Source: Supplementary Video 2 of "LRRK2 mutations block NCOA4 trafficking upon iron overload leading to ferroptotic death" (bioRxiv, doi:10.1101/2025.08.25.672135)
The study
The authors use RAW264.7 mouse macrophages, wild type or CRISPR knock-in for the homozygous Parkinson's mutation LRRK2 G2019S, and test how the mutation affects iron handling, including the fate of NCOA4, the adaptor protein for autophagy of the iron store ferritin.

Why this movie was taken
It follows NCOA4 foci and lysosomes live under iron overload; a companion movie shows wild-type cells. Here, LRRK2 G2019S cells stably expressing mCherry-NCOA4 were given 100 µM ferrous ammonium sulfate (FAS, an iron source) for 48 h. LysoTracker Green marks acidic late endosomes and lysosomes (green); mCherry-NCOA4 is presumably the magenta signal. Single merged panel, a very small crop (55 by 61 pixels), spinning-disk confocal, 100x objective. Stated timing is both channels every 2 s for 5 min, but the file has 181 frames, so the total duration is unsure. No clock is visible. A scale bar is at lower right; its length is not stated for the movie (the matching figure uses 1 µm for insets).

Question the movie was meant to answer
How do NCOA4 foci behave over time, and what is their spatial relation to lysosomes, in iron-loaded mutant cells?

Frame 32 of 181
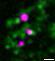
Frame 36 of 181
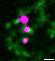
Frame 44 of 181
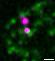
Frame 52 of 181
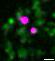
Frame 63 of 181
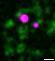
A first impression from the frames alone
Largest NCOA4 body repeatedly shows protrusions toward whichever acidic compartment is close. Seen: a faint NCOA4 extension points toward the flank compartment at 31. A short extension meets an acidic compartment at 36-37. A shoulder points to the acidic haze at about 44-47. A teardrop with a mixed NCOA4/LysoTracker tip appears at 57 and is gone by 62. The notes describe these as separate deformations; taken together they share a flank and often point to acidic signal. Inference: the lysosome may locally wet, pull or nibble a soft condensate (piecemeal capture), or a small NCOA4-positive vesicle may shuttle between the two. Such small transfers would not show as loss of the clipped main body.

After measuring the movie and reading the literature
One wandering bump, not shown to seek lysosomes
In one iron-loaded mutant macrophage the largest NCOA4 body shows a real bump that slides around one side, but its direction does not follow nearby lysosomes better than chance-timed controls, and the movie cannot tell a neighbouring particle from a change in the body's own shape.

Two tests limit this report. The test for lysosome-directed protrusion did not support it, and the test for my own alternative, a separate small particle, came out against it. Both rest on one body in one cell and one continuous event.

Iron-loaded macrophages gather the ferritin adaptor NCOA4 into dense bodies. The authors report that these enter lysosomes in wild-type cells but do not associate with them in LRRK2 G2019S cells. The first reader saw the largest mutant body repeatedly reach toward nearby acidic compartments.

A bump is really there. NCOA4 excess on the left flank passes 40 levels in 20 of 24 frames (35-58) against 1 of 30 in frames 1-30, after removing green carry-over, and the authors' panel at 120 s shows it. The faint piece at 31-34 may be carry-over. It is one bump drifting smoothly from left to upper left and back, not several separate reaches.

Its direction is not tied to the nearest lysosome. It points within 30 degrees of the nearest green peak in 9 of 26 frames (14 of 26 for the brightness-weighted peak), and lysosome positions from other times do as well. At the teardrop the correlation is 0.01, while the same test finds the alignment at 31-34. The bright lysosome recedes without the bump following. Against this reading: compared with rotated maps the match is better than average (fractions 0.22 and 0.09), correlations at 35-41 and 44-50 are positive though not significant, and LysoTracker at the tip exceeds matched rim pixels in 15 of 15 frames at 44-58 (3 of 7 at 35-41). Haze and the encoding rings seen round every focus can add to that signal. A weak bias cannot be excluded from one event.

What the bump is stays open. The known small focus beside the same body shows a separating dip in 35 of 37 frames; the bump shows none in 22, and no resolved particle appears near it in frames 15-89. An overlapping, dimmer particle (35%) and a shape change of the body (30%) are about equally likely; wetting or nibbling (15%) and a doubly labelled vesicle (15%) remain. Fusion is not shown, because area gain reverses as the second focus dims too.

The wild-type movie has no comparable free body, so mutant specificity is untested. Coalescence and piecemeal capture of NCOA4-ferritin condensates are published (PMC9452830). Only an undescribed bump on one body is left as new. Interest is low unless volume imaging with a membrane marker shows NCOA4 leaving with a lysosome.

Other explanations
(a) Shape change of the body itself, no lysosome needed: 30%. For: no dip in 22 frames. Against: nothing decisive.
(b) Lysosome wetting, pulling or nibbling: 15%. For: LTG above matched rim in 15 of 15 frames at 44-58; positive though non-significant correlation at 35-41 and 44-50; shared flank (rotation fraction 0.09 for the weighted peak). Against: time-shifted maps do as well, correlation 0.01 at the teardrop, bright lysosome recedes without the bump following; no NCOA4 seen carried off.
(c) Small vesicle positive for NCOA4 and LTG: 15%. For: both signals at the tip at 44-58. Against: haze and encoding can add green; no vesicle resolved or seen leaving.
(d) Artefact only: 5% for 35-58 (excess far above carry-over, and the figure shows it); likely for much of 31-34.
Ending by coalescence: not shown. Area rises to 54-62 px at 57-61, then returns to 48-50 at 62-65 while the second focus also dims: probably focus.

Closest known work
Nearest opened: PMC9452830 (Ohshima 2022). Same: live NCOA4-ferritin condensates, coalescence of two, piecemeal autophagosomal capture, endosomal uptake, wetting proposed. Differs: HeLa, iron-depleted or normal medium, LC3 or RAB5-Q79L markers, no LRRK2 mutant. Left as new: only one undescribed, unresolved bump on one body in an iron-loaded G2019S macrophage.
PMC10196804 (opened): iron-induced insoluble NCOA4 condensates; same material, no such live deformation in passages read.
PMC13490738 (opened): the source's journal version, same claim.
PMC7782522 (not opened; search): p62 gels with several autophagosomes forming on them; different cargo.
PMC10191439 (not opened; search): shape fluctuations of stress granules in live cells; different condensate, relevant to rival (a).

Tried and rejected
Separate particle as a firm conclusion: failed the dip test. Fusion by area gain: second focus changes too. Single-disc radius: unstable beside the second focus. NCOA4 loss: body clipped at 255, not measurable. Duplicate frames: none. Three-dimensional position and lysosomal membrane contact: cannot be tested in a single-plane LysoTracker movie.

